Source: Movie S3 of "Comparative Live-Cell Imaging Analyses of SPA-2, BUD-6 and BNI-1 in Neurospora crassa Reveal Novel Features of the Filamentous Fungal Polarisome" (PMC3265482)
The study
The authors film three GFP-tagged putative polarisome proteins (a complex linked to polarized growth in yeast) in living cells of the filamentous fungus Neurospora crassa, at many developmental stages, and compare where each is found and when.

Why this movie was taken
It covers the germling stage. Germinated asexual spores (conidia) can form germ tubes and conidial anastomosis tubes (CATs), protrusions through which germlings can interact and fuse. The cells express SPA-2-GFP, the polarisome scaffold protein, from the ccg-1 promoter (strain probably NCLAP5-1); no injury or drug is mentioned. Top panel: SPA-2-GFP fluorescence, shown in grey (brighter means more signal). Bottom panel: transmitted light, same field. The matching figure uses z-projections of confocal sections; probably the same here. Clock 0 to 38 min over 20 frames, so about 2 min apart. Scale bar 5 µm according to the matching figure. No label marks which protrusion is a CAT or a germ tube.

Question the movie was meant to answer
Where is SPA-2-GFP in neighbouring germlings, and do its location and the cells' growth change over time?

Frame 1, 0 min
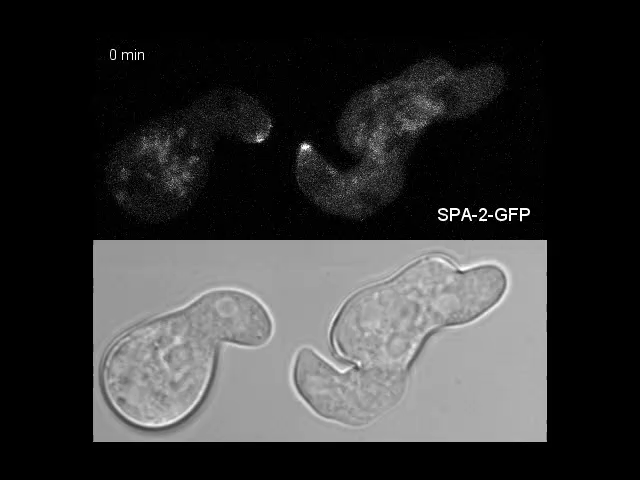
Two Neurospora germlings, each a swollen conidium that has pushed out protrusions, lie a few micrometres apart, and both have assembled a polarisome at a tip facing the other. A walled fungal cell under turgor extends where secretory vesicles deliver membrane and wall-building enzymes. In yeast, Spa2 scaffolds the formin and its partners that organise actin cables toward that site, so a cortical SPA-2-GFP patch should mark where a cell is set to grow. Known work shows that CATs home toward one another by chemotropism before fusing; the movie can test whether SPA-2 follows that steering.

Here SPA-2 forms a compact cap at the apex of the right germling's hooked protrusion. In the left germling it sits off-centre, on the flank of the blunt tip nearest its neighbour, as if the growth axis is being turned that way. This facing arrangement suggests a CAT pair, though one frame cannot show growth or attraction. The right germling's opposite protrusion has no cap, so it is probably not extending now: polarity seems concentrated at one site per cell. The dim, patchy signal in the cell bodies is probably an unrecruited SPA-2 pool, shaped by organelles that exclude it, perhaps with some autofluorescence.

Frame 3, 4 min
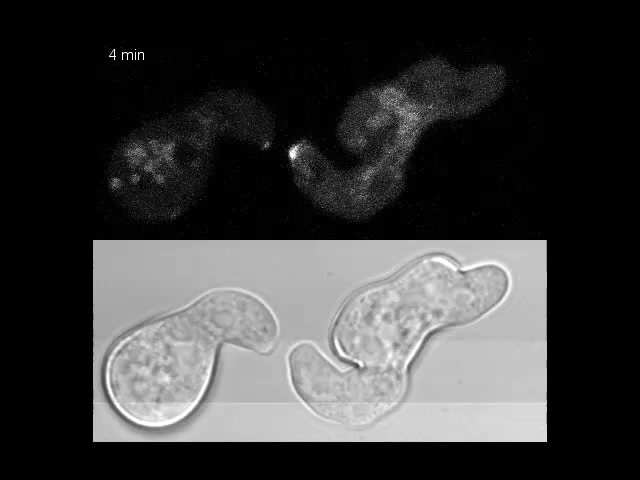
Both germlings are turning growth toward each other, and the polarisome leads the turn. In the right germling, SPA-2 leaves the top of the hook, spreads weakly along the side facing its partner at 2 min, then gathers there as a bright cap by 4 min as that side bulges outward. In the left germling, the flank that carried the off-centre patch has pushed out into a small corner, with SPA-2 still at its point. The gap between the tips has roughly halved. This supports a CAT pair homing by chemotropism: a local cue probably repositions the polarity site, and exocytosis then follows it. The opposite protrusion, still without a cap, barely changes.

The left patch is strong at 2 min when the right one is weak, and the reverse holds at 4 min. In Neurospora, MAK-2 and SO alternate between partner CAT tips, but one swap cannot establish such a rhythm for SPA-2, and a focus shift could contribute. Patches inside the cell bodies rearrange, probably as organelles move.

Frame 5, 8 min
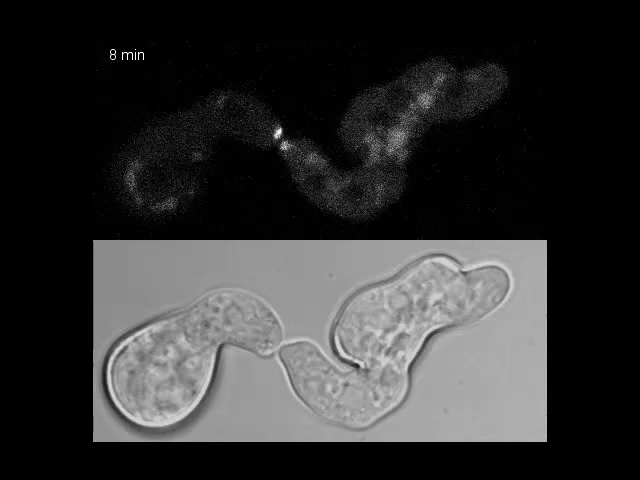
The two germlings have brought their tips into contact, and each now holds a polarisome at the meeting point. Up to 6 min the right germling did most of the closing: its SPA-2 cap stayed compact and bright while its apex sharpened and advanced, leaving a gap of only about half a micrometre, as expected if exocytosis is focused on a small patch of wall. The left germling lost its visible patch at 6 min, then by 8 min built a bright one slightly away from its earlier corner, on the side where the partner arrives, and its own flank pushed outward there to help complete the contact. It probably reassembled its polarity site toward a nearby partner signal rather than holding a fixed axis.

SPA-2 dominance has passed from left at 2 min to right at 4–6 min and back to left, and each cell advanced most while its own patch was strong. That is suggestive of alternation, but both patches are present now and the run is short. The two spots remain separate, so the frame supports touching, not fusion; cell-wall adhesion and breakdown cannot be seen here.

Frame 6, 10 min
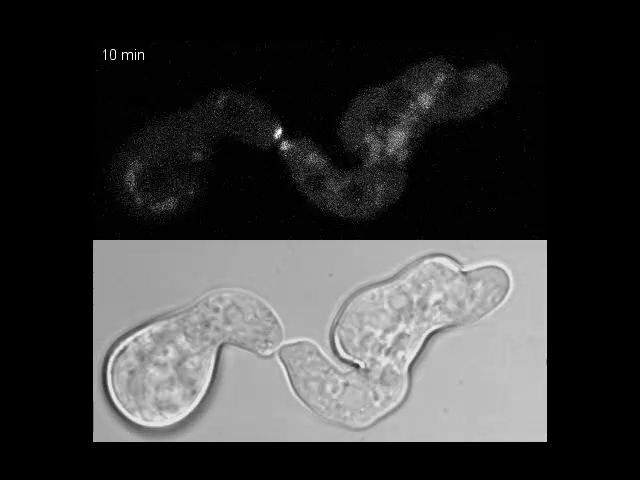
The two germlings cannot be judged at this time point, because both views reproduce the 8 min image: the SPA-2-GFP speckle and the positions of organelles inside the cells are the same, with only the brightness changed. In a living germling organelles shift noticeably within two minutes, so this is almost certainly a repeated image rather than a still cell. The last reliable state is therefore that of 8 min, with tips touching and a separate SPA-2 patch on each side of the junction, the left one brighter.

The frame cannot show whether extension paused once the walls met, whether the polarisomes persisted for two minutes, or whether partners alternate. If SPA-2 does remain at the junction in later frames, it would probably be directing secretion for adhesion and wall remodelling rather than tip advance. Nothing yet indicates a fusion pore or cytoplasmic mixing.

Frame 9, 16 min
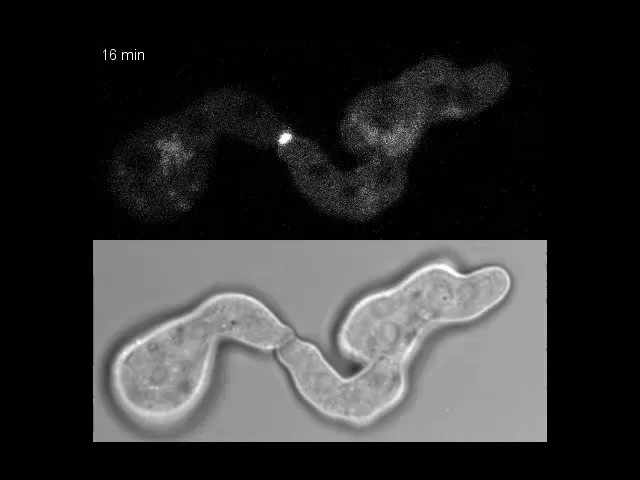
Both germlings now concentrate their polarisomes on the shared contact instead of on separate tips. The two SPA-2 patches have drawn together into one irregular spot by 12 min, and by 16 min this is a brighter, compact spot at the junction. It probably contains scaffold from both cells pressed against their adjoining membranes, too close to resolve, although one cell could supply most of it. The joint accumulation gives no further support to alternation, at least after contact. The 14 min fluorescence repeats that of 12 min, so it adds no evidence of persistence.

The tips' pointed contact has become a broader, flattened interface, although changing focus exaggerates the outlines. Secretion has probably shifted from tip advance to adhesion and local wall remodelling. A boundary still crosses the junction at 16 min, and the diffuse SPA-2-GFP drops abruptly there, with the left neck about half as bright as the right one. The two cytoplasms therefore still look separate, with no open fusion pore evident. The right germling's opposite protrusion remains without a cap and hardly lengthens.

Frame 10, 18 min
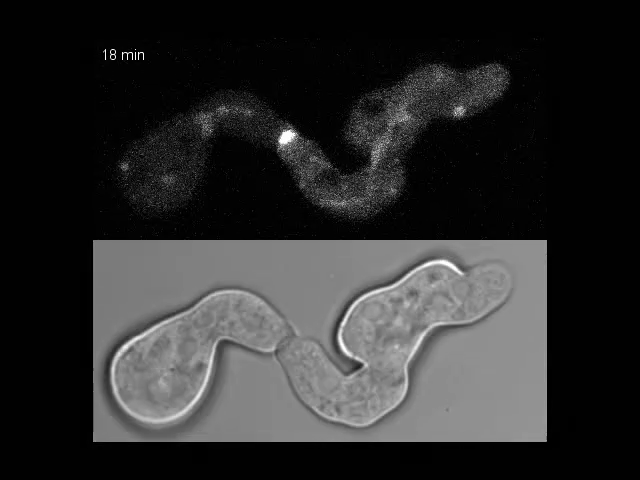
Both germlings keep their main polarisome at the shared contact while small secondary SPA-2 foci appear elsewhere on their cortex. The junction spot persists and looks slightly larger, so the scaffold is still being held there about ten minutes after touching, consistent with continued local secretion for adhesion and wall remodelling. A boundary still separates the tips in transmitted light, giving no sign of an open pore.

In the right germling, a diffuse patch at 16 min on the flank near the base of the opposite protrusion has condensed into a distinct spot. The left germling shows a fainter one at the conidium's far pole. Neither site bulges, so these may be nascent polarity sites, perhaps for germ tubes, or transient clusters. They weaken my early idea of one polarity site per cell.

The dim internal signal now forms streaks through both necks, probably as cytoplasm and organelles rearrange, though the focal plane has also shifted. It does not show exchange between the cells.

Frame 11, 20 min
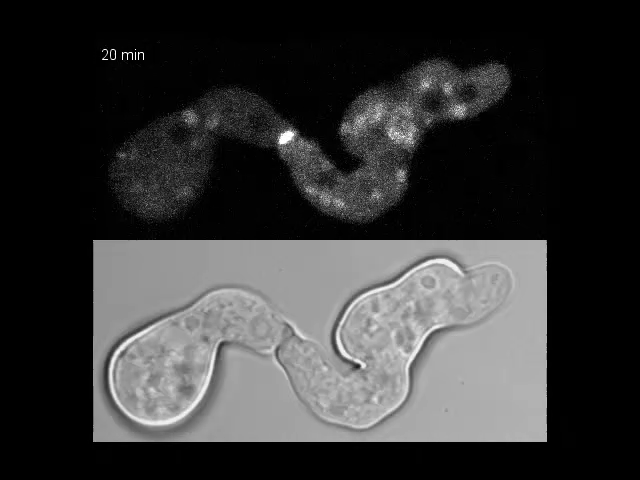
The two germlings hold their polarisome at the shared contact, where SPA-2 now forms a compact bar lying roughly along the interface. That shape fits scaffold held against the adjoining membranes, probably still targeting secretion to adhesion and wall remodelling. Neither cell visibly lengthens and a boundary still crosses the junction, so there is no sign of an open pore.

The secondary foci have diverged. The one at the left conidium's far pole has nearly faded, which favours a transient cluster. The flank spot on the right germling persists and looks broader, but the wall there does not bulge, so it remains only a candidate polarity site.

Inside the right germling, diffuse signal and streaks have given way to bright clumps around dark, rounded areas, probably vacuoles or other organelles excluding the protein. Organelle movement or a focal shift could explain this, and autofluorescence may contribute. It need not mean new SPA-2 recruitment.

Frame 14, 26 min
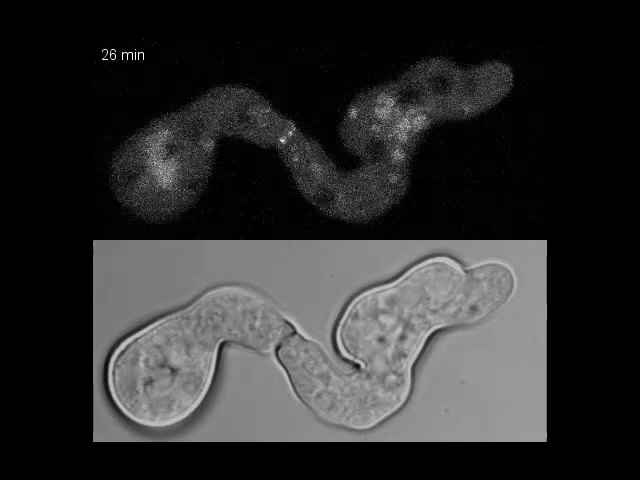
The two germlings are probably fusing: their diffuse SPA-2-GFP begins to even out across the contact just as the polarisome there is dismantled. At 20 min the left neck next to the junction was about half as bright as the right one; the ratio rises to roughly three quarters by 22 min and reaches equality by 24 min. The left conidium, far from the contact, also gains on the right germling's hook, from about 0.55 to 0.9 of its brightness by 26 min. The focus changes little over this interval, so cytoplasm mixing through a newly opened pore is the likeliest cause, although both cells carry the same label and no single molecule is followed across.

SPA-2's compact bar narrows by 22 min, becomes a thin, broken line by 24 min, and by 26 min is mainly two weak spots about 1.1 µm apart with a dim gap between them. They could be scaffold left at the rim of the pore seen edge-on. In other Neurospora germlings the lipid kinase MSS-4 expands around the opening fusion pore (PMC3521734). The transmitted-light boundary keeps dark shoulders, as the remaining outer wall would, and does not resolve the pore.

In the left germling a streak crosses the neck at 24 min and a broad cloud fills part of the conidium at 26 min, perhaps contents on the move. The right germling's flank spot has almost gone without a bulge, which favours a transient cluster over a new germ-tube site.

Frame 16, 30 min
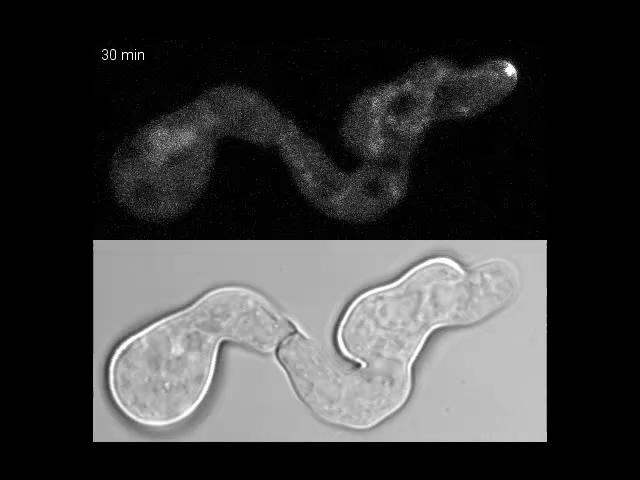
The right germling has moved its polarity from the finished contact to its opposite protrusion, which had stayed without a cap until now. At 28 min SPA-2 forms a thin crescent at that apex while the junction keeps only faint dots; by 30 min the crescent is a compact, bright cap and the junction spot is gone. The brief overlap suggests a handover, perhaps because the two sites compete for a limited SPA-2 pool, though this movie does not track individual molecules. The tip has advanced only about half a micrometre since 26 min, so recruitment appears to precede clear growth. The protrusion may be resuming growth as a germ tube.

Loss of SPA-2 fits completed work at the contact. Diffuse signal now stays nearly level across the junction, and the left conidium has become about as bright as the right germling's hook, which supports the cytoplasmic mixing inferred at 22–26 min. If so, the new cap could draw on scaffold from both former cells. The dark line still seen at the contact is then probably residual wall around a pore. The left germling builds no new cap. At 28 min, one of its internal patches overlies a rounded organelle, so some internal signal is probably vacuolar GFP or autofluorescence rather than free scaffold.

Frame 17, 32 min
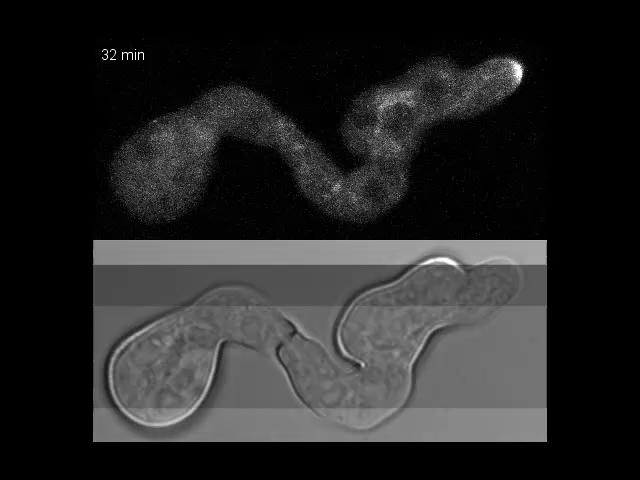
The right germling is now building new tip at its opposite protrusion, which behaves like a germ tube. SPA-2 has spread from a compact, slightly off-centre spot into a crescent capping most of the apex, and the tip has moved forward by roughly 0.6 µm in 2 min in the fluorescence, its largest step so far. With the scaffold in place, actin cables probably now deliver vesicles across the dome. This supports recruitment preceding growth, though the bright cap may exaggerate the edge, and banding and defocus make the transmitted-light outline a poor check.

No SPA-2 patch returns to the contact, and the left germling still lacks a cap, so polarity remains committed to this one apex. Diffuse signal runs through both necks without a step at the junction, as expected if the two cells now share cytoplasm. The dark shoulders persist there while the line between them looks less complete, which could be the pore or merely changed focus.

In the right conidium, signal outlines a dark rounded compartment, probably a vacuole excluding SPA-2. The left conidium's bright cloud has dispersed, favouring moving contents over a stable SPA-2 site.

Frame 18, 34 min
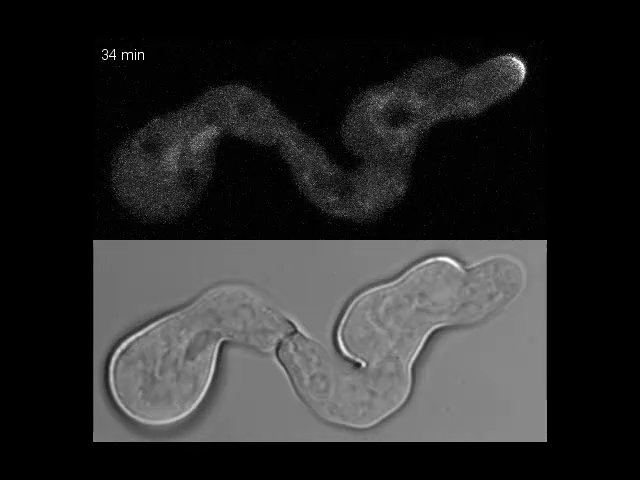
The right germling keeps extending its opposite protrusion, and its polarisome has spread to match a dome-shaped growing apex. SPA-2, thick and concentrated at 32 min, is now a thinner, dimmer crescent reaching further along the upper side of the dome. The tip edges forward again in fluorescence, by about 0.3 µm, and the transmitted-light outline, now free of banding, agrees. Vesicle delivery is probably distributed over the whole dome, giving a rounded germ tube, although the small step means growth is slow. The thinning may be redistribution of scaffold or partly focus.

The contact stays without a SPA-2 patch, and the bright specks in the adjoining necks have gone. The dark boundary between the cells looks more continuous again, so the gap I noted at 32 min was probably focus. Diffuse signal nevertheless remains nearly even across it and between the two conidia, so the line probably marks residual wall beside a pore out of this plane rather than a complete partition.

In the left conidium, elongated bright signal near the neck overlies a similarly shaped dark body in transmitted light. This is probably an organelle, perhaps a vacuole holding GFP or autofluorescent material, rather than a new polarity site.

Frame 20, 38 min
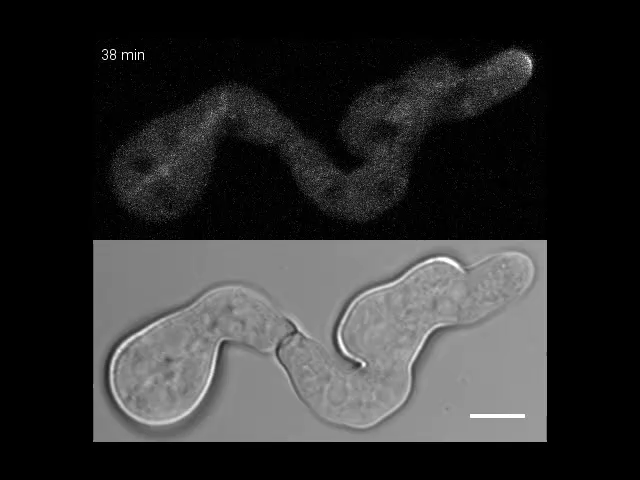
The right germling keeps extending its germ tube, with the polarisome staying at the advancing apex. By the scale bar the tip gains roughly 0.7 µm in 4 min in fluorescence, now clear growth following SPA-2 recruitment. The cap contracts toward the upper front of the dome at 36 min, then reforms as a dimmer crescent further around the front by 38 min. The scaffold is probably being continually exchanged and repositioned as vesicles add wall, with bleaching or focus contributing to the dimming.

No SPA-2 returns to the contact and the left germling builds no cap, so the switch from contact to germ tube has held to the movie's end. Diffuse signal still spans the necks without a lasting step and the two conidia stay similarly bright, so the earlier equalisation was not a passing fluctuation. The pair probably remains joined as one compartment that grows at a single apex, although a boundary line persists in transmitted light and no organelle is seen crossing it.

Dark rounded compartments shift within both conidia. The left one's dark body is gone by 36 min and its bright signal becomes a long streak, favouring moving organelles or cytoplasm and weakening my vacuole identification.

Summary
Germlings grow by targeted secretion. The polarisome is thought to organise actin cables that bring vesicles to a cortical site, and SPA-2 marks that site. At 0 min each germling held a SPA-2 patch at a tip facing its neighbour, about 2.4 µm away. The patches shifted as growth turned inward (2–6 min), and the tips touched by 8 min. The two patches drew into one junction spot by 12 min, which was a bright bar at 20 min while the pointed contact broadened. SPA-2 was probably then directing secretion for adhesion and wall remodelling. It thinned from 22 min and had left the contact by 30 min.

As it thinned, the two cytoplasms evened out. The left neck was half as bright as the right one beside the contact through 20 min and equal to it by 24 min, and the left conidium caught up with the right germling's hook by 28 min. The pair had therefore probably fused, with a pore opening at about 20–24 min, although a dark boundary line persisted in transmitted light.

At 28 min the right germling began capping its opposite protrusion, which until then had advanced little. That tip gained roughly 1.6 µm between 30 and 38 min, behaving as a germ tube. The left germling built no new cap.

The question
The movie answers clearly where SPA-2-GFP concentrates and that this changes with growth. It sits at facing tips (0–6 min), on both sides of the new contact (8 min), at the shared interface (12–22 min, clearest at 18–20), then at the right germling's opposite apex (28–38 min). Dim signal fills both cells throughout. Homing and germ-tube extension each occurred where SPA-2 was concentrated, whereas at the contact it accumulated after advance had largely stopped and left as the cytoplasms equalised. The movie answers only partly what SPA-2 does: one pair, without perturbation, shows association rather than cause. CAT identity and fusion are inferred. The 10 min image repeats 8 min in both views, and the 14 min fluorescence repeats 12 min.

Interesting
First, SPA-2 left the contact as diffuse signal equalised (22–26 min), and a new cap then formed at the right germling's far apex (28–30 min). Pore opening may release the scaffold, and the joined cell may then reassign a shared, limited pool. The sequence is clear but the mechanism is a guess. Pairing SPA-2-GFP cells with cells carrying a differently coloured cytoplasmic marker would date mixing; photoconverting junction SPA-2 would test reuse; changing SPA-2 dose would test competition.

Second, the brighter patch changed sides before contact: right at 0 min, left at 2, right at 4–6, left at 8. This could reflect alternating partner signalling, as known for MAK-2 and SO, which exchange at tips on a cycle of about 8 min (PMC4238974). Confidence is low: few cycles, and focus may contribute. Faster volumetric imaging of SPA-2 with labelled MAK-2 in many pairs would test it.

Third, a SPA-2 spot formed on the right germling's flank, near the base of the future germ tube (16–22 min), then faded without bulging. It could be a failed polarity site or an organelle at the edge. Confidence is moderate to low; co-imaging BNI-1, active Rho GTPases and a membrane marker would separate these.

